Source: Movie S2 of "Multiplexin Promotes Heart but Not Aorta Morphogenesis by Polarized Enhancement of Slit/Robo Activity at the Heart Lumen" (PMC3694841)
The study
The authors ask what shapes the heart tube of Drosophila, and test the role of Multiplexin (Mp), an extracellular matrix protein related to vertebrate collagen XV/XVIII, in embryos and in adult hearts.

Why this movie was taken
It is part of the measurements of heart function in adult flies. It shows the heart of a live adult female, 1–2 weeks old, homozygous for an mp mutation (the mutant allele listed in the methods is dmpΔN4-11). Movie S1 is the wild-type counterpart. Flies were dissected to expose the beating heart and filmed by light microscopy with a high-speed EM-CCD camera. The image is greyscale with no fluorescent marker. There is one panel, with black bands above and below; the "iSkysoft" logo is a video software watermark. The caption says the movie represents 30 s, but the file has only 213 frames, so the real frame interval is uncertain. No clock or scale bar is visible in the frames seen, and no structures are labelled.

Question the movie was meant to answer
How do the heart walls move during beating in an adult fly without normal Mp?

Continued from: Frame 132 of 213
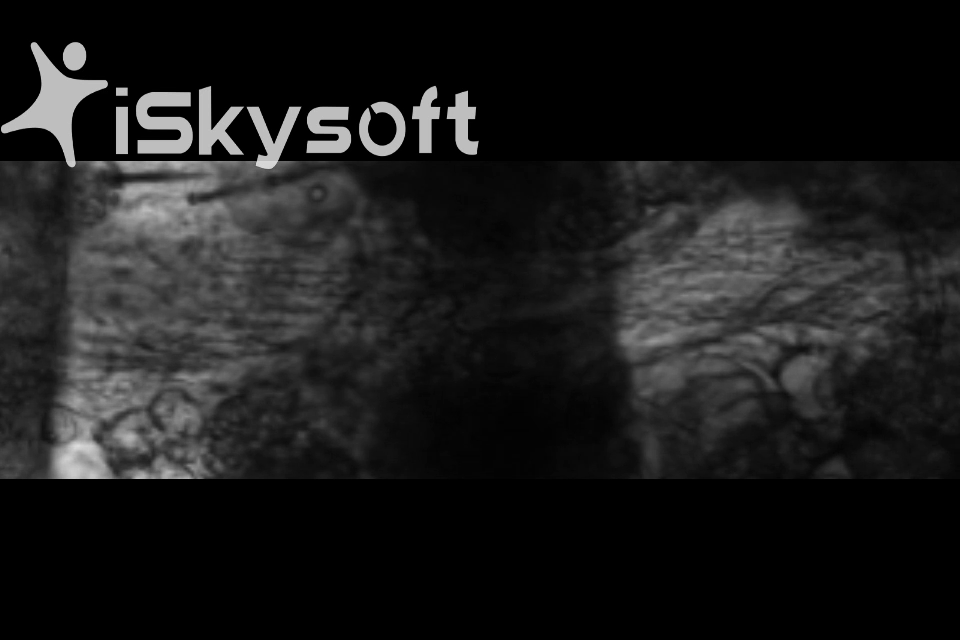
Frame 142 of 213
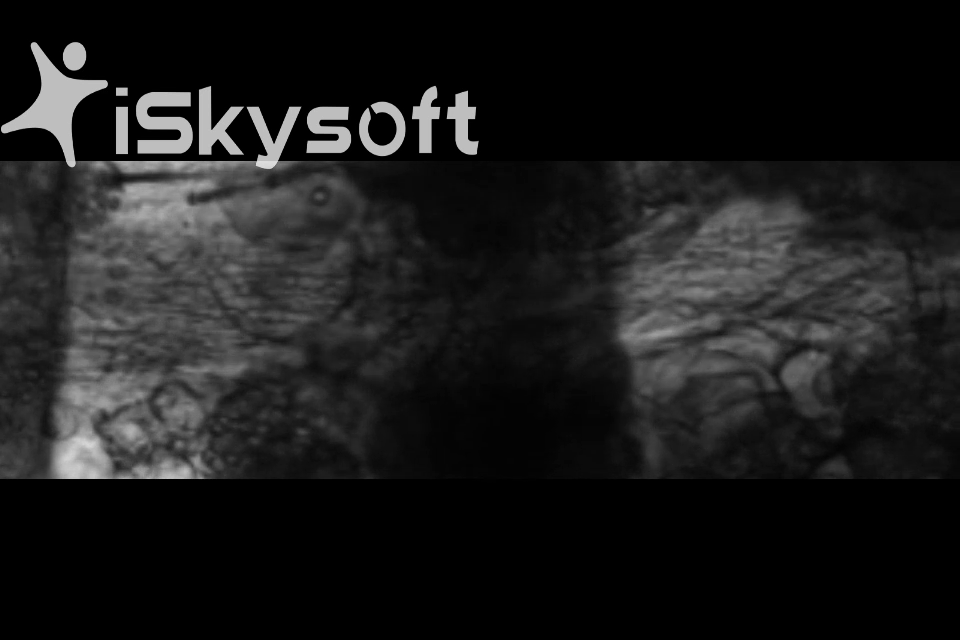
The mutant heart fires on the predicted beat and begins to refill. Both stretches are quiet at frame 134. At 135 the wall beside the presumed nephrocyte has drawn in to a clear edge, while the other stretch has hardly moved; both are narrowed at 137 and hold most of it through 139. They loosen together at 140 and are largely reopened by 142. This repeat of the same order at onset strengthens the case for a conducted wave, and the 28-frame interval shows steady pacemaking. Release remains nearly simultaneous, so the wave is seen only in the contraction.

The notch stays at the wall edge while tension is held and fades after 140, as the line already lying deeper lengthens into a long curve by 142. The small V is not distinguishable at 137–139 but reappears at 140–142, where the relaxing wall edge dips inward. It therefore follows the contraction cycle: it may be a crease that contraction hides or reshapes, or ostial lips, since the wild-type heart of Movie S1 shows V-shaped lips at its wall notches as it relaxes.

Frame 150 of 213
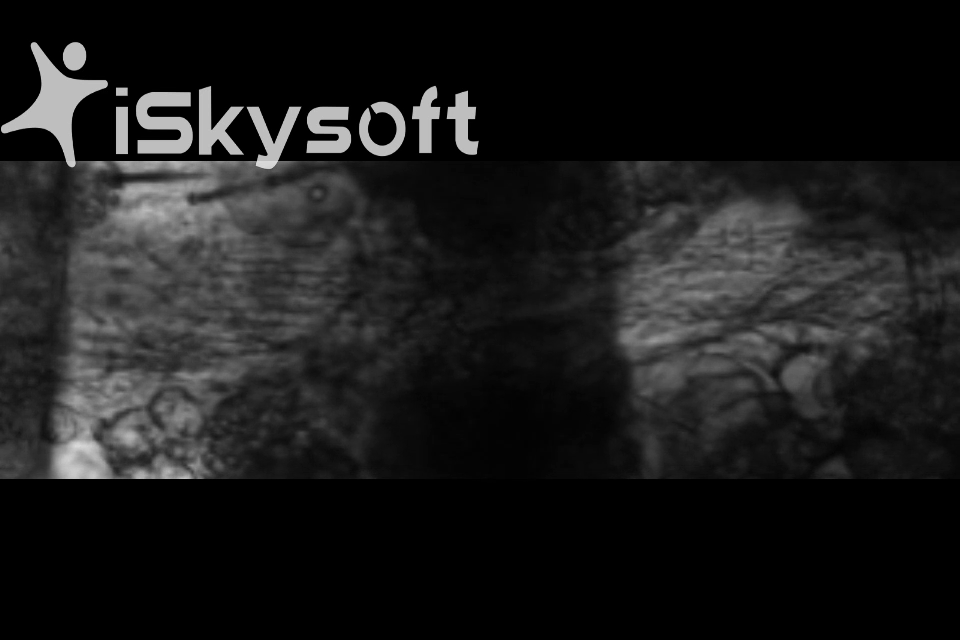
The mutant heart finishes refilling and settles into diastole again. At frame 142 the presumed nephrocyte has about a quarter of its outward movement left and the lobed tissue about a third. The nephrocyte is nearly at rest by 146, when the lobed tissue still has almost a fifth to go; it arrives by about 150. The second stretch is at rest by 146, so its muscle releases tension as fully as the first, and no later.

The long curve stays clear through 143, thins at 145–146 and is nearly gone by 147–149, roughly 12–14 frames after contraction began. It fades largely in place while the fibres around it remain visible, which still fits either ostial flaps coming to rest or slack wall being pulled taut.

The small V also changes: both arms are visible to about 146, then one weakens, leaving mainly the short oblique mark seen in the previous diastole. Its shape therefore follows the filling cycle too, as expected of ostial lips or of a shallow wall crease that passive stretch partly flattens.

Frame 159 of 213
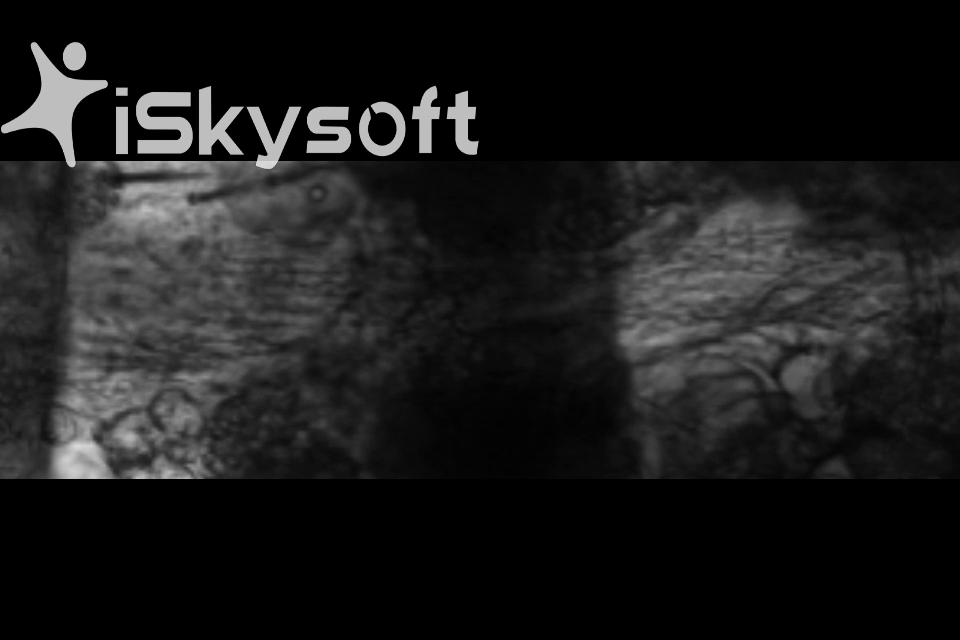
The mutant heart stays in diastole from frame 150 to 159. The presumed nephrocyte and the striated fibres of both stretches hold their positions, the lobed tissue finishes the last twentieth or so of its outward movement, and neither stretch twitches or tightens early. The cardiomyocytes are probably at low calcium with few force-bearing cross-bridges, while passive tension in the muscle, remaining matrix and attachments sets the resting width.

The long curve does not return, but the short oblique mark remains steady near the nephrocyte. This fits a crease or ostial lip whose form changes during filling and then stays put once the wall stops moving, although a fibre junction could look the same.

The wall has again settled to a stable position, so the passive balance is repeatable over these beats; its stiffness relative to wild type cannot be read from this. About 24 frames have passed since the last onset, and the earlier spacing predicts the next contraction near frame 163.

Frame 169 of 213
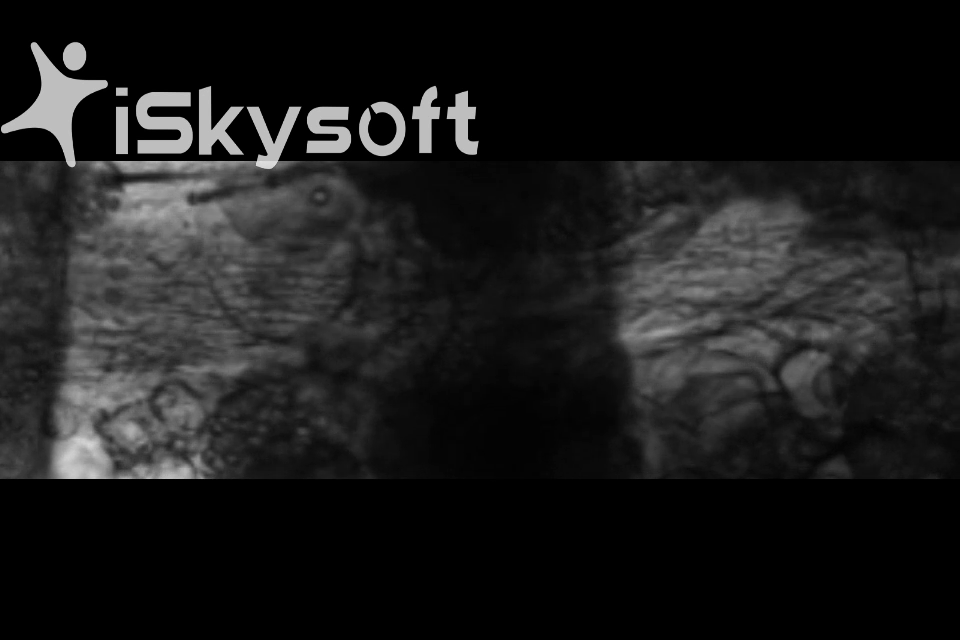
The mutant heart contracts again on schedule and is partly through refilling. Its wall is quiet at frame 161. At 162 the stretch beside the presumed nephrocyte has drawn in to a faint edge, while the other has hardly moved. Both are strongly narrowed at 164 and hold most of it through 166. They loosen together at 167 and are largely reopened by 169, when the lobed flank of the first stretch keeps the most narrowing, about a third. This onset follows the last by about 27 frames, so the pacemaker and the probable conducted wave both remain steady.

The notch is not yet distinct at 162 but is clear by 164, so it forms as tension builds, after the edge begins to move. The oblique mark fades with onset, and a small V reappears at 167 as the wall slackens, as ostial lips or a crease could. The notch is breaking up at 167, and the deeper line has become a long curve by 169. Ostial lips squeezed together and then released could do this, but buckled wall could too.

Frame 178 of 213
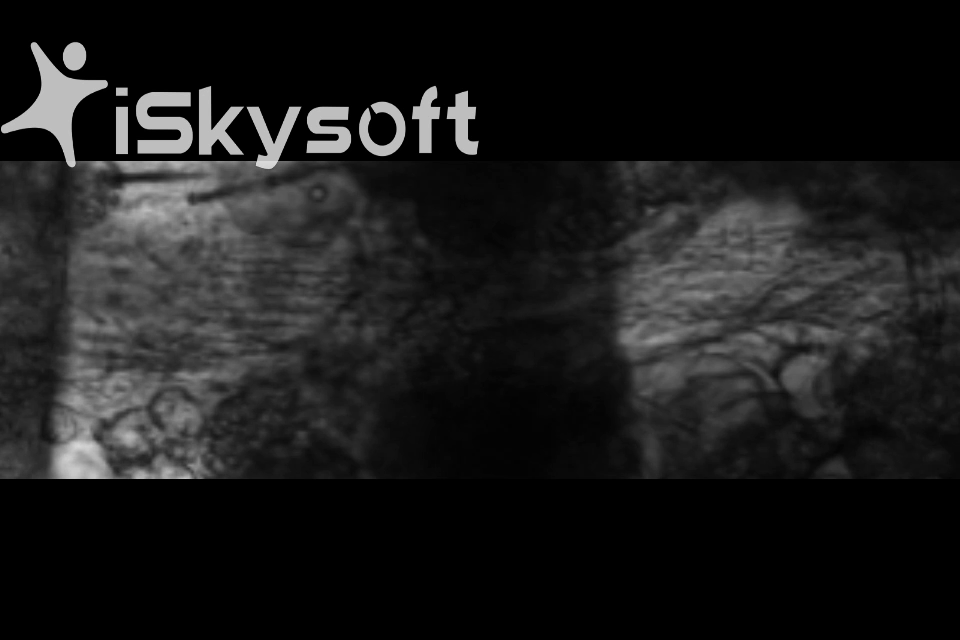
The mutant heart finishes this refilling and comes to rest in diastole. The presumed nephrocyte has completed most of its outward movement by frame 172, while the lobed tissue still has a fifth of its path left then and arrives only around 178. In the second stretch, the wall spreads a little further over the pale tissue beside it and is at rest by about 172–173, ahead of that lobed flank. The cardiomyocytes have probably released most of their active force, leaving passive tension in muscle, matrix and attachments to set the width.

The long curve is clear through 171, weakens at 172–173 and is gone by 175, again about 13 frames after onset. It fades in place while the lobed flank makes its last movement, so its visibility tracks the end of filling, whether it is an ostial lip or slack wall.

The V keeps both arms to about 173–175, then one fades and the oblique mark remains, as in the previous beat. This repeat fits lips coming to rest or a crease that is partly flattened by stretch.

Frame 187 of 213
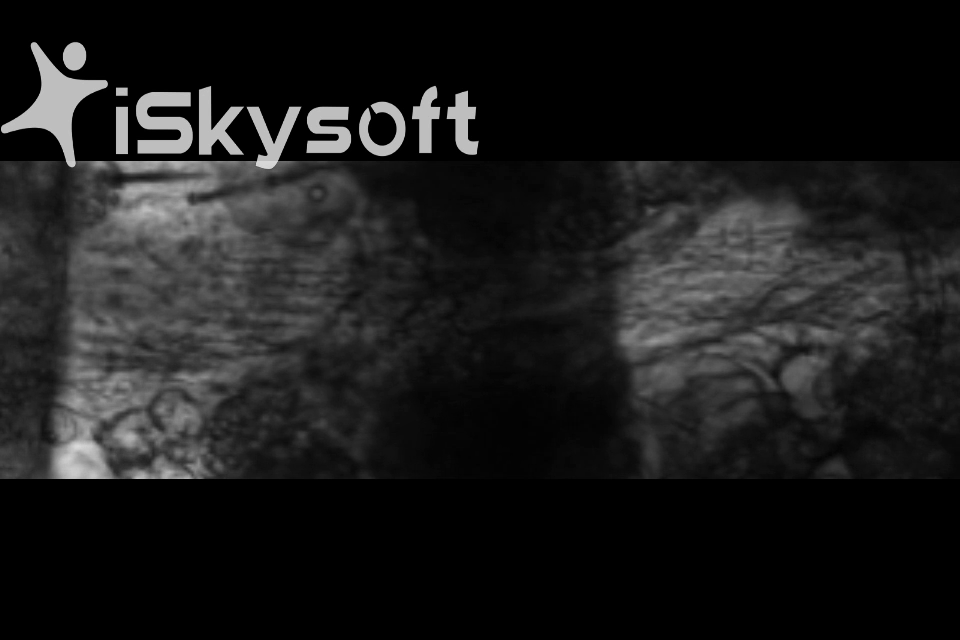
The mutant heart stays in diastole from frame 178 to 187, with no visible contraction and no widening beyond the last small outward movement of the lobed tissue. The presumed nephrocyte and the striated fibres of both stretches keep their positions. The short oblique mark also stays unchanged and the long curve does not return, as expected if both change shape only while the wall is moving.

The second stretch rests as quietly as the first, with no local twitch. Its lag at each onset therefore still looks like conduction from the first stretch, with no sign of a second pacemaker firing independently. Calcium is probably low in both stretches while the pacemaker cells drift toward threshold, but neither can be seen here.

About 25 frames have passed since the last onset, so this rest is of normal length for this heart; the next contraction is expected near frame 189 or 190.

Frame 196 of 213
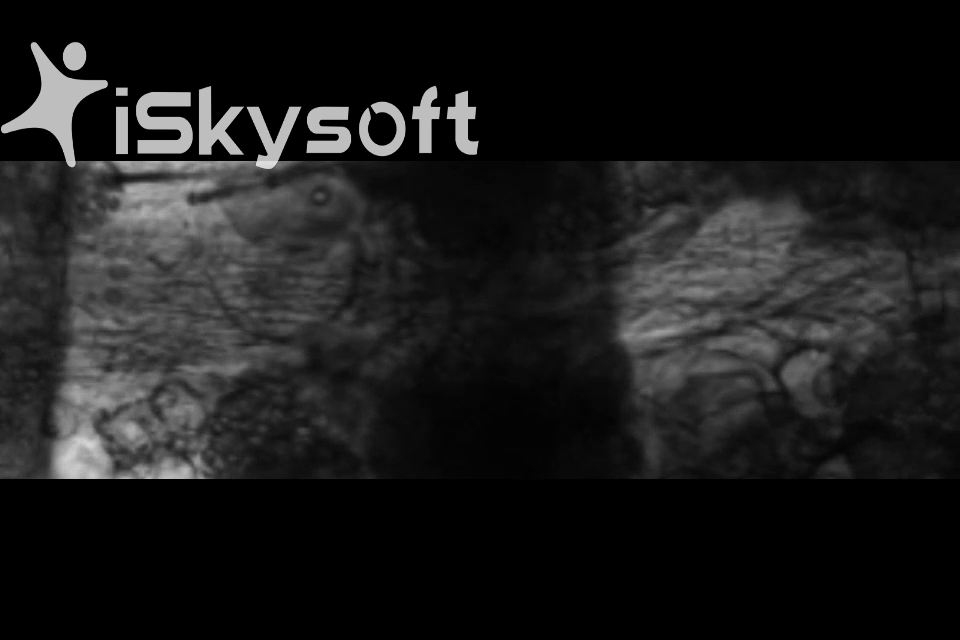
The mutant heart fires when expected and is already partly refilled. By frame 189 the wall beside the presumed nephrocyte has pulled in to an edge, with a faint notch, while the other stretch has hardly moved. That one narrows at 190 and further by 191, so the probable conducted wave runs in the same order again, about 27 frames after the last onset.

Both flanks are drawn inward, the lobed tissue as well as the nephrocyte, as expected if circular myofibrils shorten around the whole tube. The narrowing takes about two frames and holds through 193. Both stretches loosen from 194 and are largely reopened by 196, with no lag between them; the lobed flank of the first keeps the most narrowing.

The notch deepens while tension is held and has faded from the edge by 195. The V then returns, and by 196 the line deeper in the tube is a long curve. This cycle is reproducible, but still does not separate ostial lips from slack, buckled wall.

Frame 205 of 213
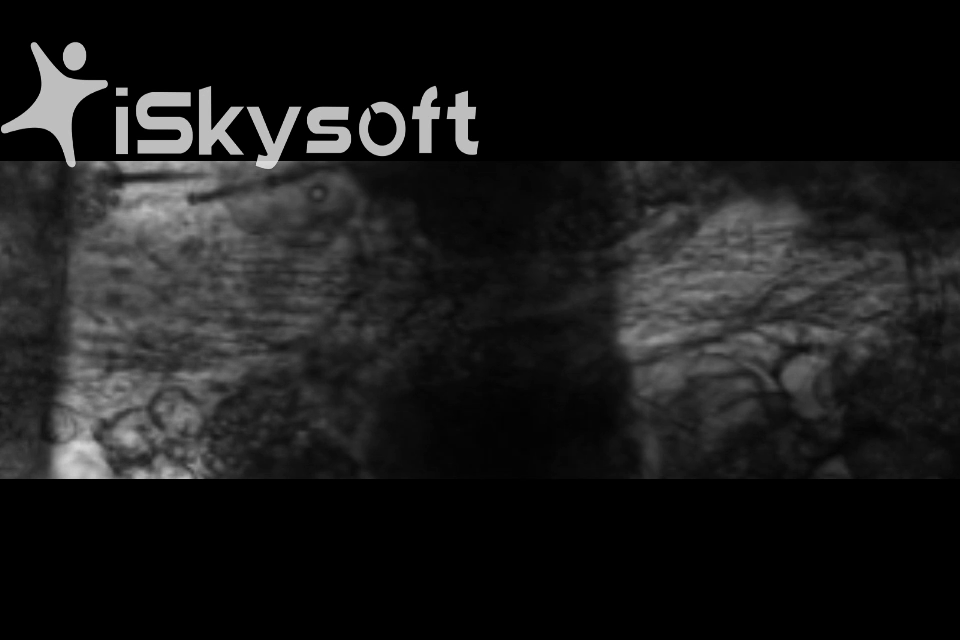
The mutant heart finishes refilling and settles into diastole again. The presumed nephrocyte covers its last quarter of outward movement mostly by frame 200, while the lobed tissue, with over a third left at 196 and a sixth at 201, comes to rest only around 205. The second stretch is near rest by about 199, so only the lobed flank of the first shows the long tail. The cardiomyocytes have probably released most of their active force, so the wall stops where the filling load balances passive tension in muscle, remaining matrix and attachments.

The long curve is clear through 197, weakens at 199 and is gone by about 202, again roughly 13 frames after onset. Longitudinal fibres run uninterrupted through its former place, so it probably belongs to another layer, such as an ostial lip or a fold of the circular muscle. One arm of the V fades over the same frames, leaving the oblique mark.

At the earlier spacing, the next contraction would fall near frame 216, after the movie ends.

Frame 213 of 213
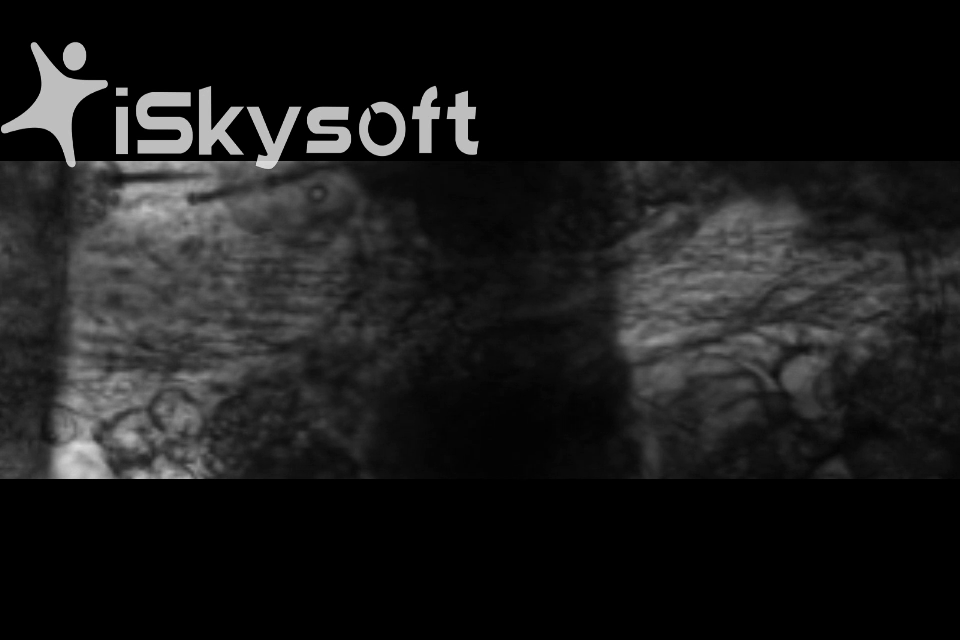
The mutant heart stays in diastole to the end of the movie. The presumed nephrocyte and the striated wall of both stretches hold their positions from frame 205 to 213, the lobed tissue completes its last small outward movement, and the short oblique mark remains while the long curve stays absent. About 24 frames have passed since the last onset, so the missing contraction is not a skipped beat.

Across the movie, this heart contracted seven times at intervals of about 27–29 frames. In every beat the stretch beside the nephrocyte led the other by about half a frame to one frame, while both loosened together and reopened to a steady rest, the lobed flank last. Without normal Mp, regular pacemaking, probable conduction and relaxation therefore all still work in this fly. The tube's dimensions, how far its wall moves, or the beat rate could still be abnormal, but judging those needs a scale, a frame interval and comparison with wild-type flies. The identity of the long curve, ostial lip or buckled wall, also remains open.

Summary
The adult fly heart is a muscular tube. Its pacemaker cells fire without nerves, circular myofibrils narrow the lumen, and passive tension in wall, matrix and attachments helps reopen it. This heart, without normal Mp, began seven contractions near frames 24, 52, 80, 107, 135, 162 and 189, every 27–29 frames. In each, the wall narrowed within about two or three frames, drawing in the presumed nephrocyte and lobed tissue by nearly the same amount every time, and stayed narrowed for a few more. It reopened quickly at first; most of the wall was at rest about 10 frames after onset, the lobed flank only after about 15. It then stayed quiet until the next beat (for example 95–104 and 178–187), with no skipped or extra beats. In all seven beats the stretch beside the nephrocyte began to narrow first, so a conducted wave is probable; both stretches loosened together. Calcium, voltage and flow were not visible.

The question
The movie answers partly. Without normal Mp, the walls move inward rapidly, hold, recoil in a fast then slow phase, and rest in a stable diastole. Frames 162–178 show one cycle well, with 169 part-way through refilling; frames 76, 123 and 213 show nearly identical resting positions. The wild-type fly of Movie S1 moves its walls in the same sequence, with the same order at onset. It beats more often: 12 contractions in the same number of frames, about every 17, against 7 here. The contraction itself lasts about as long (5–6 frames at half narrowing), so the mutant's longer cycle is mostly longer rest. This assumes equal frame intervals, and one fly each cannot assign it to Mp. Neither movie shows whether the mutant tube is too narrow or too wide, or its excursion too small: wall edges are indistinct at rest, and there is no scale. Beats per second are unknown.

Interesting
1. The stretch beside the nephrocyte begins contracting about half a frame to one frame before the other (80–81, 107–108, 189–190), but both release together. Wild type shows a similar lag, so it is probably ordinary conduction from one dominant pacemaker and not an effect of losing Mp. I am confident of the order, less of the cause. Calcium imaging along the heart would test it and measure speed.

2. A notch at the wall edge marks each contraction, and a line deeper in the tube lengthens into a long curve during refilling (clear at 169, absent at 123 and 213), with a small V nearer the nephrocyte. In wild type, paired notches on opposite flanks open into V-shaped lips as the wall relaxes, as ostia would, so the mutant's notch and V may be ostial too. The long curve could be a lip, or wall that buckles when slack. Its recurrence is certain; its identity is not. Focal series with labelled muscle, and tracer particles in the hemolymph, would separate these.

3. Relaxation has a slow tail after every beat, but only in the nephrocyte stretch, mainly on its lobed flank; the other stretch settles sooner, and the matching wild-type stretch is at rest by about 10 frames after onset. The tail could reflect slow filling, viscoelastic matrix, lingering cross-bridges or drag from the attached tissue. Because it is local, a link to Mp is a guess. Fitting its time course in wild-type, mutant and rescued hearts, and after blocking muscle activation, would test this.

